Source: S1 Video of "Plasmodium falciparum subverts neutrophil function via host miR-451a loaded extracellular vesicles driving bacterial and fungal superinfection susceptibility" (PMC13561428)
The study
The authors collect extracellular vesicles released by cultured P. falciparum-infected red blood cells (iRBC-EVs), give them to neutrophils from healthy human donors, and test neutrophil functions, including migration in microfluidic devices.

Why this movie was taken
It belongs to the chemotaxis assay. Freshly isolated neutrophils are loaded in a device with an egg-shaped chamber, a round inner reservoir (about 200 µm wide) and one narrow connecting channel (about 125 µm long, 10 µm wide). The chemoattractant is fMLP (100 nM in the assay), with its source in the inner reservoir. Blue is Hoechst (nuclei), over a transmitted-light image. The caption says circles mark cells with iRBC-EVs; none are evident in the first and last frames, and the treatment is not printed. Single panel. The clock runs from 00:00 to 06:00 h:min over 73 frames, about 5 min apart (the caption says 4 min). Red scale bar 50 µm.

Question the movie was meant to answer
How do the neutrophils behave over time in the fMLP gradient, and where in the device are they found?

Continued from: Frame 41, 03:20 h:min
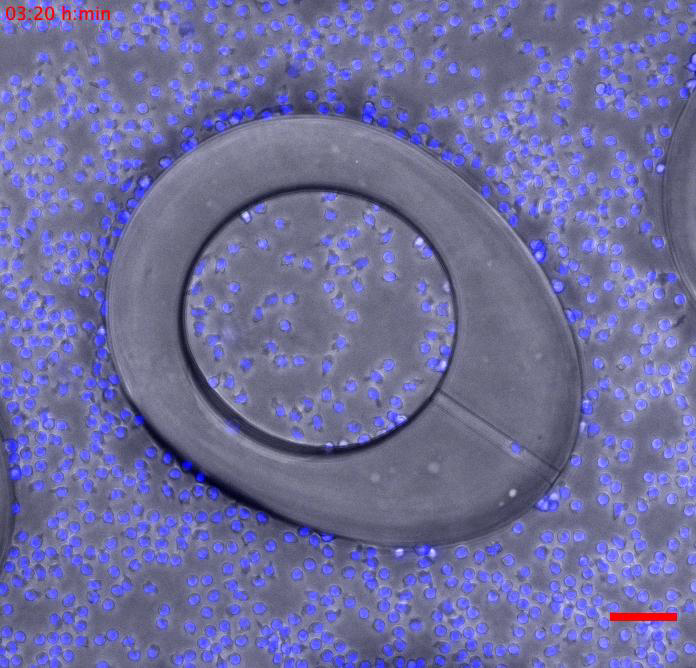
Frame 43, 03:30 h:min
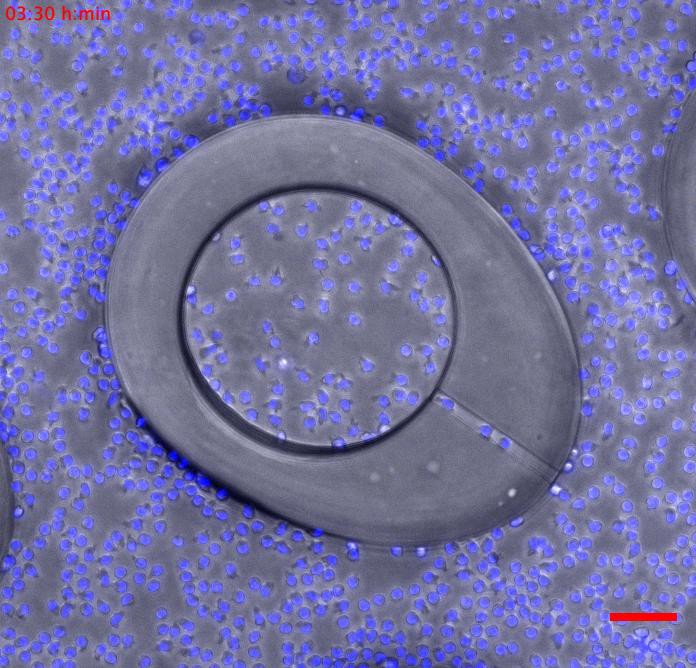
At least two more neutrophils have entered the narrow channel, so traffic has restarted after a stall. The outer-half cell barely moves from 03:20 to 03:25, but by 03:30 there are three cells: one at the inner end and two near mid-channel, the outermost about 6 µm farther in than that cell was. Direction cannot be settled. An inward train would need the stalled cell to move 25 to 60 µm (about 5 to 12 µm/min), with followers from the entrance clump, which has dispersed; this would fit residual fMLP attraction. An outward file is as likely: a cell stood at the inner mouth at 03:25 and could have stepped about 14 µm into the channel, while the stalled cell hardly moved. Reservoir numbers, near 80, are too blurred by overlapping cells to show a gain or loss of one or two.

Inside, polarised cells form a file across the centre and a small group around a bright cell at 03:25, then both loosen, again suggesting brief contacts or weak LTB4 signalling.

Outside, the tight wall group spreads along the wall by 03:30, while cells crowd in the adjoining carpet, so its contacts were reversible too.

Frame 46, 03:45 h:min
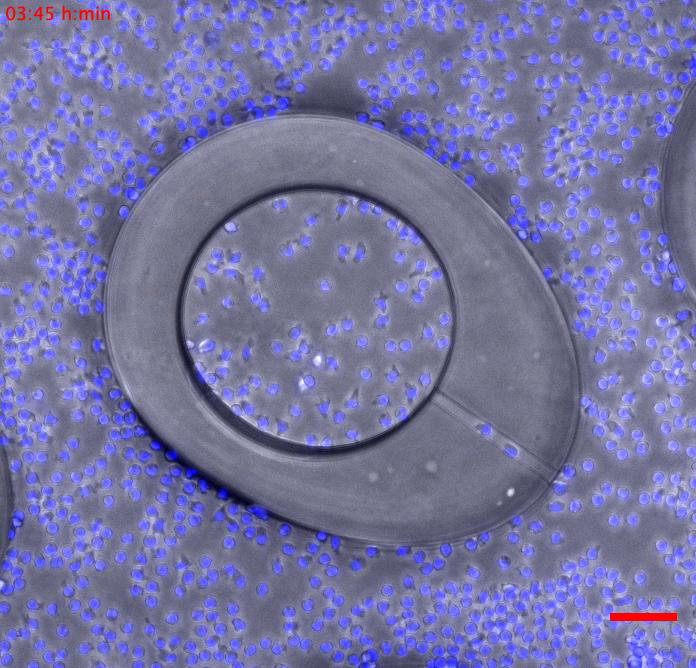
Neutrophils in the channel are probably crawling outward, so the three seen at 03:30 look more like an outgoing file than an inward train. They keep their order but lie farther out at 03:35 and again at 03:40. The innermost covers 20 to 30 µm in each 5 min step, about 5 µm/min, while the outermost nears the outer end. By 03:45 only two remain, one about 12 µm deeper than the rear cell at 03:40 and the other just beyond mid-channel, and a cell sits at the outer entrance. The leader may have left while the rear cell reversed, although a fresh cell from the reservoir is possible. Such back-and-forth travel suggests weak fMLP guidance, through a flattened gradient or FPR1 desensitisation. Reservoir numbers stay near 80, so recruitment has been at a plateau since about 03:00, although the ground outside the entrance is well stocked with cells.

Inside, two bright cells come together by 03:45 with neighbours close by; chance contact or local signalling could explain this.

Outside, a broad gathering against one wall shrinks to a tight knot by 03:40, then loosens, so cohesion again lasts only minutes.

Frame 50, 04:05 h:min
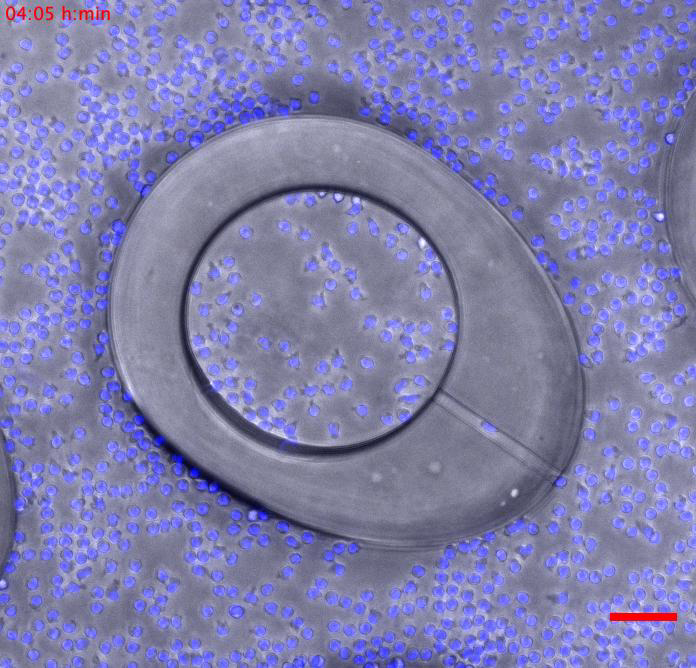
Two neutrophils in the channel are now crawling inward, which supports the reversal I suggested at 03:45 and shows that some attraction toward the fMLP source persists. The pair lies close together at 03:50, advances about 10 µm by 03:55, then faster by 04:00, when the leader has covered another 25 µm (5 µm/min) and a third cell has entered the outer end. By 04:05 only one remains, near mid-channel, so the leader has probably entered the reservoir. A cell now sits at the outer entrance, so the newcomer may have turned back while the follower slipped about 8 µm outward; a 50 µm advance by the newcomer is the alternative. The reservoir holds about 82 cells, at most a few more than at 03:00.

Inside, the bright pair has separated by 03:55, and small groups of polarised cells keep changing, so those contacts were brief. Motility is beginning to fade, however: up to a third of the cells now lie within 4 µm of a previous position after 5 min, where earlier hardly any stayed put.

Outside, a wall clump disperses by 03:50 and another tightens by 04:00, then spreads. A patch in the adjoining open carpet lasts from 03:55 to 04:05, although cells may be exchanging within it.

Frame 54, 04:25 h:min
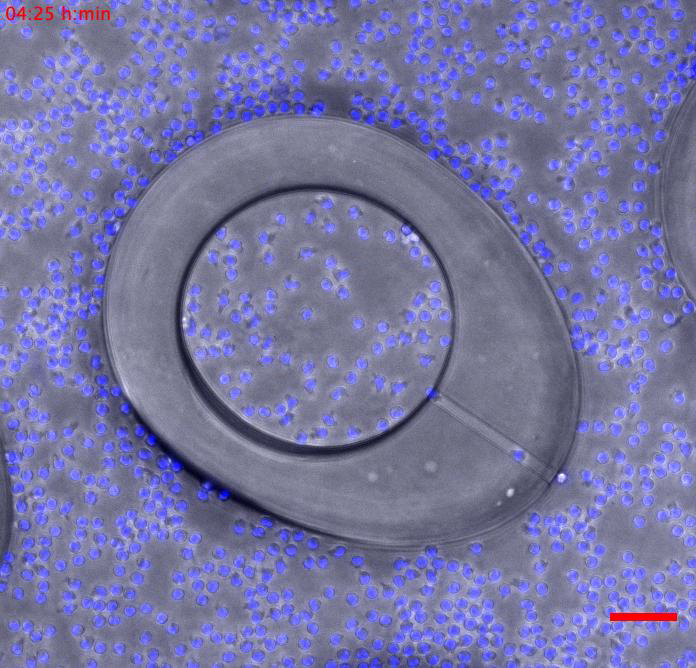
At least one neutrophil in the channel is slowly backing out, so forward guidance by fMLP looks weak here. The cell near mid-channel at 04:05 lies about 15 µm farther out at 04:10, advances roughly 8 to 9 µm in each of the next two steps, then almost stops by 04:25. Its average of about 2 µm/min is far below earlier apparent crossings. This makes my alternative at 04:05, a follower backing up, likelier than a newcomer advancing inward. A flattened gradient or FPR1 desensitisation could contribute. A rounded, bright cell shifts along the wall to the outer entrance by 04:25, and another cell occupies the inner mouth, its direction unknown. Reservoir numbers hold at about 82.

Inside, cells packed near the inner mouth spread out, while a few gather around bright cells on the wall by 04:25, perhaps through adhesion or local signalling. A typical cell now shifts only about 5 to 6 µm in 5 min, at most half the earlier step, so motility itself is waning.

Outside, the open-carpet patch loosens by 04:10, and cells form a denser row along the adjacent wall by 04:25, consistent with wall guidance.

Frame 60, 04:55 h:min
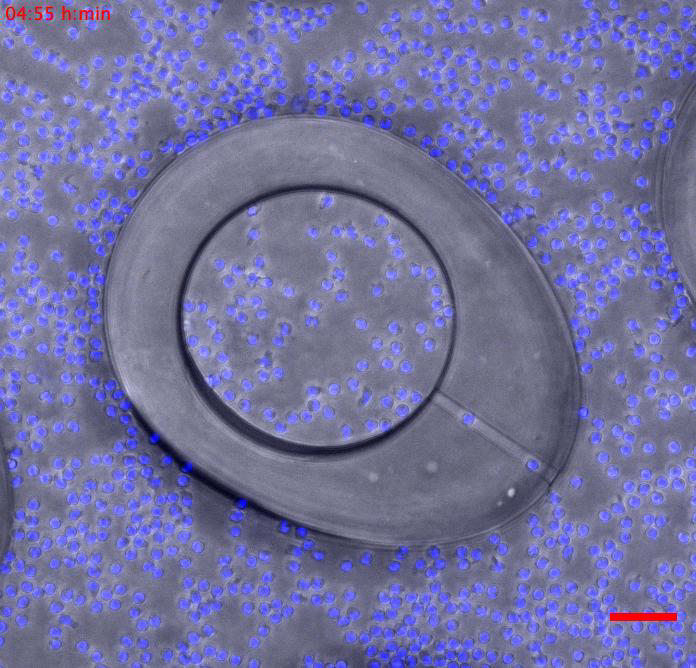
At least one reservoir neutrophil is now crawling outward into the channel, against the presumed fMLP gradient, the clearest outward track so far. The cell at the inner mouth at 04:25 moves steadily deeper, covering roughly 30 µm by 04:50 (6 to 9 µm per 5 min, then about 4), and slows to about 3 µm by 04:55 without quite stopping. A second reservoir cell steps into the inner end at 04:40 but is gone by 04:45, so entry from this side can be brief. The cell ahead, already backing out, advances another 12 to 15 µm by 04:30, then stays about 20 µm short of the outer end. This supports the slow exit I read at 04:25, although neither cell has left. Flattened fMLP or FPR1 desensitisation could weaken inward guidance; confinement may keep them polarised outward, and the slowing matches that of cells elsewhere. Reservoir numbers hold at about 81 to 82.

Inside, a group packed by the wall far from the channel at 04:40 loosens within minutes, while others line the wall beside the inner mouth by 04:55. Almost half the cells now shift less than 4 µm in 5 min.

Outside, the row along the wall persists, whereas a clump by the neighbouring chamber loosens after 04:35, so wall guidance outlasts cell-cell contacts here.

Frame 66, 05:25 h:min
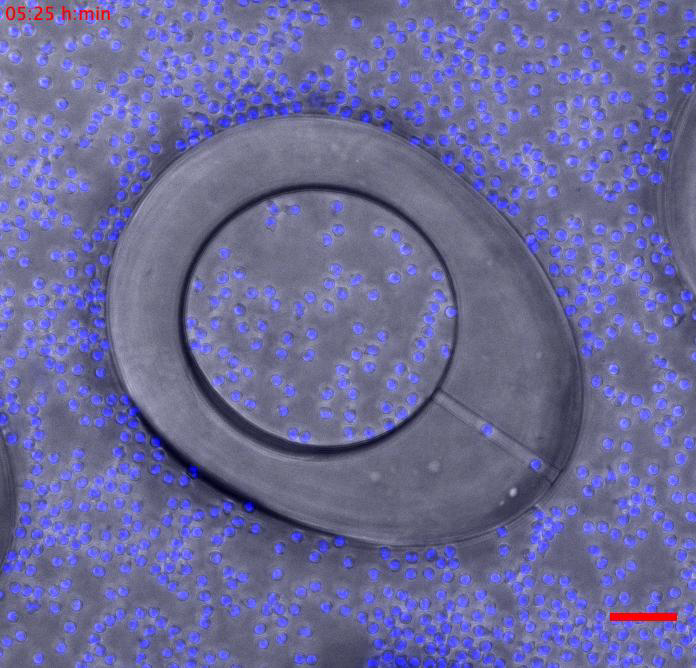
Neutrophil exchange through the channel has stopped, and motility is failing across the device. The same two cells stay in the channel for the whole half hour, and the reservoir holds a constant 82 or so, so nobody crosses. The inner cell keeps creeping outward, covering only about 15 µm by 05:25, roughly 0.5 µm/min and slower than before. The cell ahead of it stays in place, about 20 µm from the outer end. These two are not exceptional: about 60% of reservoir cells now move less than 4 µm in 5 min, most have rounded up, and carpet cells are slowing too. A general decline, through FPR1 desensitisation, fMLP loss, fatigue or imaging stress, therefore explains the stall more simply than trapping of two cells; in other work, neutrophil speed in uniform fMLF also fell over four hours (PMC5789854). Several carpet cells bunch near the outer entrance by 05:25 without entering. The stalled cell may block them, but that remains a guess.

Inside, a minority still move: a group at the wall at 05:10 gives way to a file running alongside it by 05:20, consistent with wall guidance or cells following one another.

Outside, a dense patch far from the channel tightens around 05:05, then loosens, while the row along the chamber wall persists.

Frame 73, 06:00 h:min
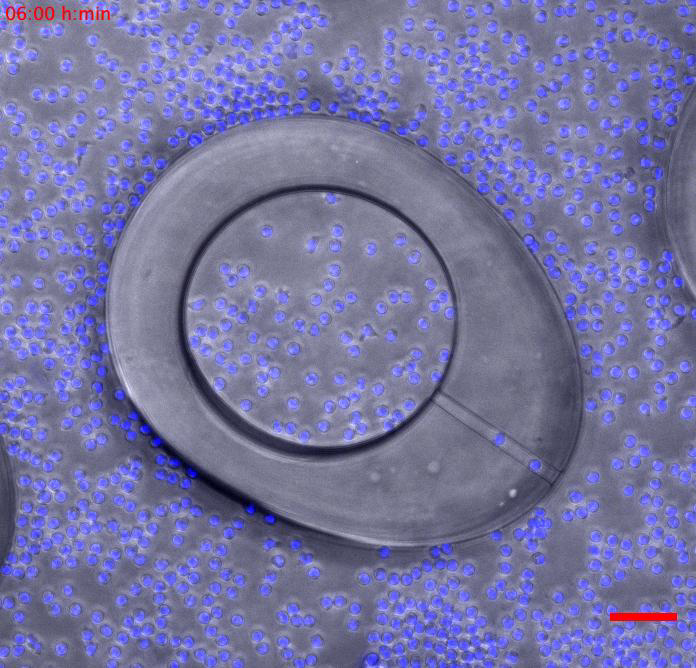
Neutrophil recruitment ends at a standstill, with motility largely lost. No channel crossing is visible, and the same two cells remain inside it. The inner cell crawls outward another 11 µm or so by 05:35, about 1 µm/min, then stops, while the cell ahead of it stays put. A gathering on the outer wall near the entrance persists through 06:00, tightening into a knot without feeding cells in. The stalled pair may block it, but lost guidance and lost motility would be enough.

Inside, about 82 cells remain, and about two thirds move less than 4 µm in 5 min. A few still shift, as when a pack beside the inner mouth at 05:50 has loosened by 05:55, but most are round, without fronts or tails. Their nuclei stay discrete and Hoechst-positive, so mass death or NET release is not evident, although the movie carries no viability dye.

Outside, the wall row far from the channel becomes a band several cells deep, consistent with wall guidance or slow local packing. Over six hours, about half of the net entry came within the first 40 min and nearly all of the rest by about 03:00, and most neutrophils stayed outside; without a stated treatment or control, this cannot be attributed to iRBC-EVs.

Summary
Human neutrophils normally sense fMLP through FPR1, which polarises actin growth to the front and myosin contraction to the rear, so they crawl up a gradient. Here the narrow channel links the outer carpet to the fMLP reservoir. At 00:00 most cells outside are round, and about nine have already entered. Recruitment is fastest until 00:40, when about 43 cells are inside. It then continues at less than half that rate, to about 57 at 01:25, 67 at 01:45 and 78 at 03:00, although the ground near the entrance has refilled by about 01:30. After that the count levels off near 80 to 82.

By 01:10 polarised cells have spread across the reservoir, and from about 01:40 they repeatedly gather and disperse within minutes. From about 03:00 channel traffic turns hesitant and probably runs both ways. Motility then fades: the share of reservoir cells moving less than 4 µm in 5 min rises from about 15%, no more than chance overlap, to about two thirds after 05:25, and carpet cells slow as well. Two cells creep outward in the channel and stall, no crossing is visible from 04:55 to 06:00, and by the end most cells are round. Directed entry levels off first; general motility fails later.

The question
The movie answers this in large part. Neutrophils enter the fMLP reservoir over about three hours, roughly half of them before 00:40, then roam inside it, and most seem to stay (01:55, 02:50, 03:45). The great majority remain outside throughout, many along the chamber wall, and only a few occupy the channel at any time. At 06:00 about 82 cells are in the reservoir and two in the channel.

A plateau alone does not show an abnormal response: in fMLP reservoirs of a similar kind, recruitment levelled off at about 90 min and was linked to the gradient ceasing to change over time (PMC5507070). Location and net entry are clear. Individual direction often is not, because 5 min steps break most tracks, and the gradient itself is invisible. No control, stated treatment or evident EV-carrying cell is shown, so any effect of iRBC-EVs is not answered.

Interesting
1. Late loss of motility: cells with fronts and tails at 01:55–03:45 are mostly round at 06:00, inside and outside, and most barely move. This could mean FPR1 desensitisation, fMLP loss, fatigue or imaging stress. I am confident of the slowing and the shape change, not the cause. Adding fresh fMLP, or a ligand for another receptor such as CXCL8, while imaging actin and viability, and a field imaged less often, would separate these.

2. Outward creep: one reservoir cell moves about 30 µm into the channel from 04:25 to 04:50, then creeps another 30 µm by 05:35 before stopping. Confinement may sustain polarity without a gradient, or the cell may be reverse migrating. I am confident of the track. A fluorescent tracer for the gradient, no-fMLP controls and 30 s imaging would test this.

3. Brief gatherings: about 15 reservoir cells cluster at 01:40 and largely disperse by 01:50, with similar events later. Self-limiting LTB4 signalling or reversible adhesion could explain this. The clustering is clear, its cause uncertain. BLT1 antagonists, integrin blockade and comparison with simulated random encounters would help.

